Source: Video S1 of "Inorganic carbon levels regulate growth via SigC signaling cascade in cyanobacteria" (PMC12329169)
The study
The authors ask how the cyanobacterium Synechocystis sp. PCC 6803 adjusts growth and photosynthesis to the available inorganic carbon (CO2 and bicarbonate). They compare a control strain (GT-T, glucose-tolerant) with a strain lacking the omega subunit of RNA polymerase (ΔrpoZ) and lines derived from it, in ambient air and in air enriched with 3% CO2.

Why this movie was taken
It belongs to a set of live recordings made to follow the growth of single cells directly. This one shows the control strain GT-T in 3% CO2, with no drug added. Cells were grown for one day in high CO2, diluted, and imaged in a chamber at 32 °C under constant light (40 μmol photons m-2 s-1). Wide-field microscope with a colour camera; no fluorescent marker is described. Single panel, one image every 2 min for 14 h; the printed clock is hours:minutes (00:00 to 14:00). Scale bar 5 µm.

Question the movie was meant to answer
What do individual control cells do over 14 h in 3% CO2, in terms of growth, division and cell integrity?

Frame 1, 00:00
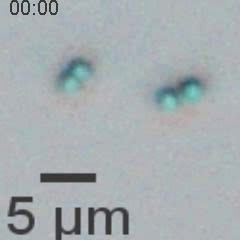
These are Synechocystis cells, single-celled cyanobacteria that live by photosynthesis. Thylakoid membranes carrying chlorophyll and phycobilisomes capture light to make ATP and NADPH, which Rubisco in the carboxysomes uses to fix CO2 into new cell material. In ambient air, cells spend energy pumping in bicarbonate to feed Rubisco. At 3% CO2 that need should ease, so light at this modest intensity may limit growth more than carbon does. A growing coccoid cell enlarges, an FtsZ ring directs constriction at its middle, and a septum separates two daughters. The movie tests how steadily undisturbed control cells repeat this cycle and whether they stay intact, giving a baseline for the strain lacking the omega subunit of RNA polymerase.

The recording starts with two doublets, both in or just past division. The left one is compact, about 3 µm long, its two lobes pressed together with a shallow notch, so its septum is probably still closing or newly closed. The right one is longer, about 4 µm, with a deep cleft between two rounded lobes, so it is further along; whether the cytoplasms are already separate cannot be resolved. All four lobes keep strong pigment contrast and a defined outline, with no sign of lysis. One frame cannot show growth rate.

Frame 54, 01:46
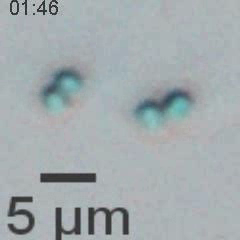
Both pairs are growing while the left one continues to separate into two cells. In the left pair, the notch between sisters deepens gradually and their centres move from about 1.5 to 2.0 µm apart. This fits septal wall synthesis and splitting rounding off the new poles, together with cell enlargement. The right pair, already deeply cleft, widens more modestly, from about 2.2 to 2.6 µm between centres, as both sisters broaden. Its change therefore looks more like growth of the newborn cells than further constriction. Focus can alter apparent outlines, but the increase in centre spacing supports real growth.

Photosynthetically fixed carbon is probably going into envelope, thylakoids and protein with no obvious lag. No lobe has begun a new constriction, so there are still four, and sisters remain in contact, as is common in Synechocystis. All keep strong pigment contrast and intact outlines. The two pairs shift together, as field drift would move them; GT-T is a nonmotile strain without the thick pili used for twitching (PMC10068330).

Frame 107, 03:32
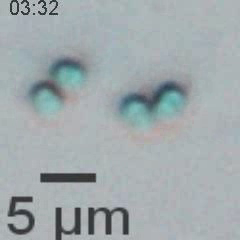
The left sisters have come apart in a single abrupt step rather than by steady widening. Their centres creep to about 2.2 µm apart by 02:12, jump to 2.8 µm by 02:14 and reach 3.0 µm by 02:16, then widen only slowly to about 3.2 µm. Growth is far too slow to add that much in two minutes, so the last shared septal wall or outer envelope probably gave way, letting the two turgid cells round up and shift apart. Peptidoglycan hydrolases split the septum in other bacteria and are probably at work here. A tilt of the pair could exaggerate the jump, but the lasting gap supports separation.

The right sisters stay joined and simply enlarge, their spacing creeping from about 2.6 to 3.1 µm, so release from a sister does not seem necessary for growth. All four cells are broader, and the upper left one is now wider than tall, possibly elongating toward its next division, though no new constriction is clear. Pigment contrast remains strong as the cells enlarge, suggesting that photosynthetic membranes are being made alongside cell volume. No cell has lysed.

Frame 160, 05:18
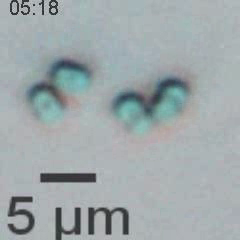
All four cells are now elongating, and the right pair has begun a second round of division. The lower right-pair cell is furthest along: a faint seam appears by about 04:08 to 04:24, then deepens until it looks two-lobed. Its sister shows a shallower waist from about 04:42. FtsZ-guided septal wall synthesis is the likely driver, though cytoplasmic separation cannot be resolved. The lower cell's lobes look unequal, but tilt could explain this as well as an off-centre septum.

The left pair has become clearly oval, supporting the earlier suspicion of elongation, but shows no definite constriction. This lag fits the right pair's more advanced division at the start.

Most cells are growing across the axis that joined them to their sister, the right pair's upper cell more obliquely. Synechocystis is known to alternate division planes, which would produce this. The right sisters still touch, so a new cycle does not await full release. Pigment and outlines remain intact.

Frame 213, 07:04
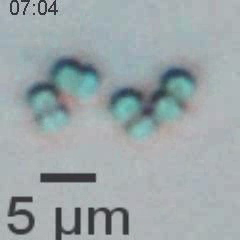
All four cells are now dividing, making eight lobes, so every lineage has entered a second round. The left sisters have caught up: the upper one shows a notch from about 05:54 to 06:12 that deepens steadily, while the lower one develops a seam and then a distinct waist, pinching in further than the upper by 07:04. In the right pair, both clefts deepen and lobe centres move from about 1.7 to 2.4–2.5 µm apart as the new poles round up, probably through continued septal wall synthesis and splitting.

The smaller lobe of the right pair's lower cell has broadened until nearly equal to its partner, which makes a strongly off-centre septum less likely, though catch-up growth is possible.

The right doublets passed their parent's 00:00 spacing of about 2.2 µm between 06:20 and 06:50, and the left ones, at 2.0–2.2 µm, are well beyond their parent's 1.4 µm. Clefts reached the depth seen at 00:00 after about 6–6.5 h, suggesting a cycle of roughly 6–7 h. New divisions lie mostly across the previous axis, as expected for Synechocystis, whose planes turn by 90° each generation (PMC5310064). Pigment and outlines persist, with no lysis.

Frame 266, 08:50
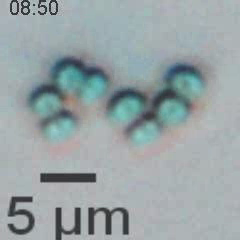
The eight daughters are moving from division into growth, with no new round of constriction clearly under way. In the right pair, sister centres move steadily from about 2.3–2.4 to 2.8–2.9 µm apart as the newborn cells broaden, so enlargement now probably contributes more than further constriction. The left pair still trails. Its lower doublet opens to about 2.6 µm, while the upper one is the last to separate, its notch deepening mainly after 07:56 into a distinct cleft.

Three daughters, both from the right pair's lower cell and the lowest of the left pair, have become oval along their shared seam, perhaps preparing for another perpendicular division. Flattening at the contact could also contribute to this shape. No sisters spring apart as the first left pair did, so residual wall or envelope probably still holds them together.

The spacing again tracks the previous generation about 6–7 h later, suggesting sustained growth. Pigment contrast persists in all eight, with no lysis.

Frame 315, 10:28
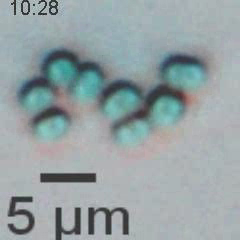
The far-right cell and its sister come apart abruptly, while the eight daughters elongate for a third round of division. Just after 08:50 their centres step from about 2.9 to 3.1 µm within two minutes and reach 3.3 µm by 08:56, then widen slowly to about 3.6 µm, while the other pairs hold their spacing. As with the first left sisters, growth is too slow for such a step, so residual wall or envelope probably gave way, letting the cells round up and shift apart. The gap opened is smaller this time. The remaining sister pairs widen only gradually, and the upper left pair remains joined.

The far-right cell also changes shape most, its pigmented body lengthening from about 2.8 to 3.5 µm, with at most a very faint waist. The right cluster's lowest cell shows two pigment lobes from about 09:30, which persist and spread from about 1.2 to 1.5 µm apart. This is probably early septation, a little over 5 h after its parent's seam, at the short end of the estimated cycle.

Both elongate roughly across their last division axis, again fitting alternating planes. The far-right cell's sister stays round, so it may lag or be lengthening along the viewing axis. The lowest left cell stays oval as it draws away from its sister, making contact flattening a less likely cause of that shape. Strong pigment and intact outlines show no lysis.

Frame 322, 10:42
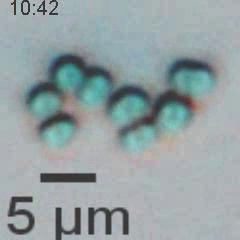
The eight cells keep their third-round state, with no completed division, release or lysis in these 14 minutes. That is expected: with a cycle of roughly 6–7 h, this is only about 4% of a generation, so volume should rise by only a few percent and outlines by less than can be measured here. Sister spacings are correspondingly unchanged, about 2.6 µm in the still-joined upper left pair.

The far-right cell stays near 4 µm long, and its pigmented interior hints at a faint midcell division from about 10:38. This is where an FtsZ-guided septum would be expected to grow inward, but the hint is too weak to call constriction. The right cluster's lowest cell keeps its tentative two-lobed look without clear deepening.

All eight shift together while keeping their arrangement, so field drift explains the movement better than pilus-driven motility. Steady pigment contrast indicates that the thylakoids remain intact.

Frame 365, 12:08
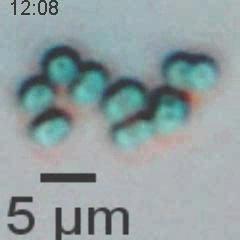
The third round of division is now unmistakable in two cells of the right lineage. In the far-right cell, the faint midcell division suspected at 10:38 becomes two pigment lobes by 10:56, then a notch that deepens until the lobe centres lie about 2.1 µm apart at 12:08. The gradual ingrowth fits FtsZ-guided septal synthesis. It comes about 6–6.5 h after the parent's waist, again supporting the cycle estimate.

The right cluster's lowest cell has kept its two lobes throughout and they have moved from about 1.5 to 2.0 µm apart, so its earlier two-lobed look was genuine septation, now proceeding at a similar pace to the far-right cell. Its larger oval sister holds two brighter pigment ends with a duller middle from about 11:10. Its outline is not constricted, so this could be an early septum parting the thylakoids or an optical effect of a broad cell. The far-right cell's sister stays nearly round with a darkened interior; it may be elongating toward the viewer, though focus could produce this.

The left lineage still trails: the lowest cell and the right member of the upper pair are growing oval, without definite septa. Sisters are therefore dividing out of step. All cells remain intact and strongly pigmented.

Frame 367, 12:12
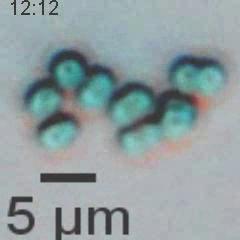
The eight cells continue their third round without a visible step: no new constriction, release or lysis occurs in these four minutes. This is about 1% of a 6–7 h cycle, so steady growth would add only about 1% to cell volume and some 0.01 µm to a cell's diameter, far below what can be resolved here.

The far-right cell keeps its midcell notch and two joined lobes, and the right cluster's lowest cell keeps its shallower indentation. Septal wall is probably still being added in both, but too slowly to show. The abrupt separation of the first left sisters was a different kind of event, a mechanical release, and nothing like it happens now.

The whole group shifts by about 0.7 µm with its arrangement preserved, again pointing to field drift rather than motility. Unchanged outlines and pigment contrast show that all cells remain intact.

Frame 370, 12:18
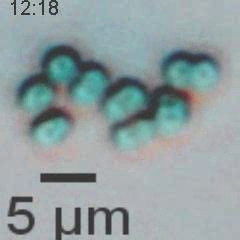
The eight cells remain at the same stage of their third round, with no new constriction, release or lysis. Six minutes is about 1.5% of the estimated 6–7 h cycle, so continued growth would be too small to see here.

The far-right cell's two lobes stay about 2.2 µm apart and joined across their notch. Septal closure there, which has already taken more than an hour since the lobes appeared at 10:56, therefore still looks slow and gradual. The right cluster's lowest cell holds its indentation. Its oval sister keeps two brighter pigment ends with a duller middle but no notch in its outline, so an early septum is possible there without being shown. The oval left-lineage cells show only faint, fluctuating unevenness, not enough to call a septum.

The colony again shifts as one, by about 0.7 µm with neighbour contacts preserved, which fits field drift. Stable outlines and pigment show no loss of envelope integrity or photosynthetic pigment in any cell, dividing or not.

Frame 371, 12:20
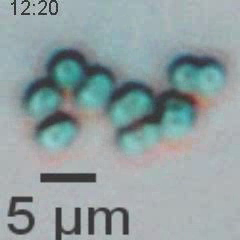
The eight cells do not visibly change in these two minutes: no new constriction, sister release or lysis occurs. That is about 0.5% of a 6–7 h cycle, so even steady photosynthetic growth would widen a cell by only a few nanometres.

The far-right cell's two lobes stay joined across their notch at the same spacing, and the right cluster's lowest cell keeps its midcell indentation, so septal wall is probably still being added too slowly to show. The other cells keep their round or oval outlines without a clear constriction.

The whole group moves about 0.7 µm in one step, back along the path of its previous shift, while every gap between neighbours holds. Stage or field movement explains this: GT-T is nonmotile and lacks the thick pili that pull motile Synechocystis strains along (PMC10068330). Unbroken outlines and steady pigment contrast show that envelopes remain intact, with no visible loss of thylakoid pigment.

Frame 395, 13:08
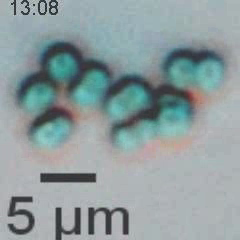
The third round of division now advances over 48 minutes, about 12% of a cycle. In the far-right cell the midcell notch deepens and the two lobe centres move from about 2.2 to 2.4 µm apart, as expected if septal wall is still growing inward while new poles round up. The right cluster's lowest cell opens by a similar amount, to about 2.3 µm between lobes.

The left lineage is probably starting too: the oval right member of the upper pair lengthens, and from about 12:44 to 13:08 a shallow waist develops between two faint pigment lobes. Its parent notched near 06:00, so the delay of about 7 h fits the estimated cycle, and the new axis again lies across the previous one.

The far-right cell's sister shows a more persistent dark band across its interior, possibly a tilted septum, though focus or overlapping lobes could explain it. The top left cell stays round. No cell lyses or loses pigment.

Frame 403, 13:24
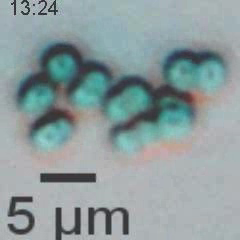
The right member of the upper left pair is now more convincingly in its third division. Its shallow waist persists and sharpens modestly over 16 minutes, leaving two pigment lobes by 13:24. Persistence makes a focus flicker less likely and fits an early septum, with FtsZ-guided wall synthesis probably pulling the envelope inward and parting the thylakoids between the daughters.

The large oval sister of the right cluster's lowest cell may be following: its pigment looks slightly indented by 13:24, but this is too faint to call constriction. The far-right cell's sister keeps its dark band, with a thin pigmented crescent beyond it. That favours a tilted division or overlapping lobes, though focus is not excluded.

The dividing far-right cell keeps its lobes about 2.4–2.5 µm apart, as expected over only about 4% of a cycle. The top left cell remains round. No sisters spring apart, and all cells stay intact and pigmented.

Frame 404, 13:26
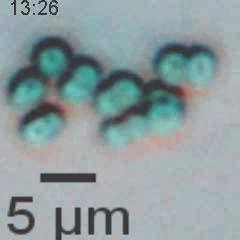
The eight cells hold their third-round state over these two minutes, with no new constriction, sister release or lysis. This is about 0.5% of a 6–7 h cycle, so wall and thylakoid synthesis can continue without visibly changing any outline.

The right member of the upper left pair keeps its shallow waist and two pigment lobes, which slightly strengthens the case for an early septum. The far-right cell's lobes remain joined about 2.5 µm apart, and its sister retains the dark band and pigmented crescent, still ambiguous between a tilted division and overlap. The lowest left cell has a faint dent in its pigment in both frames, possibly the start of constriction, but too slight to count as one.

All cells shift together by about 1 µm while neighbour spacings hold, again favouring field drift over pilus-driven motility. Envelopes look intact and pigment contrast is unchanged.

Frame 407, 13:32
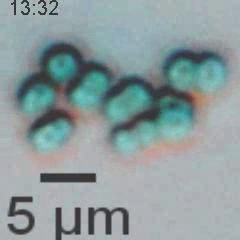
The eight cells continue their third round without a visible new step: no constriction begins, no sisters release and none lyses. Six minutes is about 1.5% of the estimated 6–7 h cycle, so ongoing growth and septal wall synthesis would be too small to resolve.

The right member of the upper left pair keeps its waist and two pigment lobes throughout, further supporting an early septum over a passing focus effect. The far-right cell's lobes stay joined about 2.4–2.5 µm apart. Its sister also retains the dark band and pigmented crescent, so the feature is stable, but tilted division and overlap remain equally possible. The faint dents suspected in the lowest left cell and the large oval cell of the right cluster do not deepen, so neither yet counts as constriction.

The colony moves back by about 1 µm with contacts preserved, undoing the previous step, as a shifting stage would. Outlines and pigment remain steady, consistent with intact envelopes and thylakoids.

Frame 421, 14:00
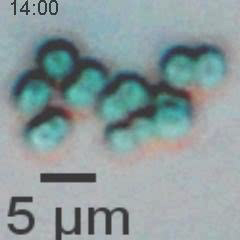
The large oval cell of the right cluster has now clearly entered its third division. Its faint dent deepens gradually until, by 13:56 to 14:00, a notch separates two pigment lobes, as expected if septal wall is growing inward and parting the thylakoids. The right member of the upper left pair keeps a slightly sharper waist, and the far-right cell's lobes move from about 2.5 to 2.8 µm apart, still joined. The far-right cell's sister keeps its ambiguous dark band, and the lowest left cell's dent stays too faint to call.

Over 14 h, four lobes became eight cells, and four of these are visibly dividing again, giving about twelve lobes. The 6–7 h estimate therefore fits the faster cells. The top left cell still shows no septum about 8 h after its parent notched, so it is slower or dividing along the viewing axis. Sustained, unsynchronised growth, steady pigment and no lysis provide the control baseline.

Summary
*Synechocystis* cells use light captured by their thylakoids to fix CO2 into new envelope, membranes and protein. At 3% CO2, carbon supply is probably not what limits them. At 00:00, four lobes formed two doublets that grew without visible delay. The left sisters came apart abruptly between 02:12 and 02:14. All four cells began a second division between about 04:08 and 07:04, giving eight lobes, mostly across the previous axis. These broadened and elongated, and the far-right cell sprang from its sister at 08:50–08:56. A third round began in the right cluster's lowest cell, two-lobed from about 09:30, and was clear in the far-right cell from 10:56. The right member of the upper left pair followed by 13:08–13:24 and the large oval cell was notched by 13:56, leaving about twelve lobes at 14:00. Successive constrictions came about 5–7 h apart in the fastest lineages. In the large oval cell the outline narrowed only about 9 h after its parent's, although a duller midline from 10:15–11:10 may mark an earlier septum, so 6–7 h is not a population average. FtsZ probably drove constriction, but it was not imaged.

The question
Control cells grew throughout, divided repeatedly and stayed intact. All four starting lobes completed or nearly completed a second division (00:00 versus 07:04), and four of the eight resulting cells were visibly dividing again by 14:00 (12:08, 13:08, 14:00). Their summed pigmented area rose about fourfold. No lysis, shrinkage or loss of pigment contrast occurred. Lysis would have been obvious: in the companion ΔrpoZ recording at 3% CO2, several cells abruptly lose their outlines and pigment. In the companion GT-T recording in ambient air, one doublet gives only about four cells in 14 h, which suggests slower division there but rests on one field. The movie answers the question clearly for growth and visible integrity in these cells. It answers only partly for division timing: septal closure cannot be resolved, some cells may divide along the viewing axis, and there are very few lineages. It does not measure photosynthesis, and one field cannot by itself show what high CO2 or the omega subunit contributes.

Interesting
1. Dividing doublets seem larger in later rounds: the right one spans about 4.3 µm at 00:00 with a deep cleft, the far-right one about 5.8 µm at 14:00 with a shallower cleft, and pigmented area rose fourfold while lobes only tripled. Mass growth may outpace division after dilution. Confidence is moderate to low, because focus changes and the dark rims thicken. Three-dimensional imaging with a membrane dye, over more lineages, would test it.

2. The right pair's lower cell gave a smaller daughter that septated before its larger sister (09:30, 12:08, 14:00). In tracked *Synechocystis*, sisters divide at closely similar times and cells add a roughly constant volume per cycle (PMC5310064), so this pair would be unusual, and a fixed size threshold alone would not predict it. Confidence is low, because tilt could mimic size and the larger sister's faint midline may mean the delay was short. FtsZ and DNA labels with volume tracking would test it.

3. Two sister pairs separated suddenly (02:12–02:14, 08:50–08:56) while others remained joined for hours. Elsewhere *Synechocystis* sisters move apart over 10–20 min, more often in isolated doublets than in clusters (PMC5310064); here the steps were faster, and the second occurred in a group of eight. Final wall splitting may be a mechanical release that varies between cells. Confidence is high for the events but low for the cause. Faster imaging with wall labelling and hydrolase mutants would test it.

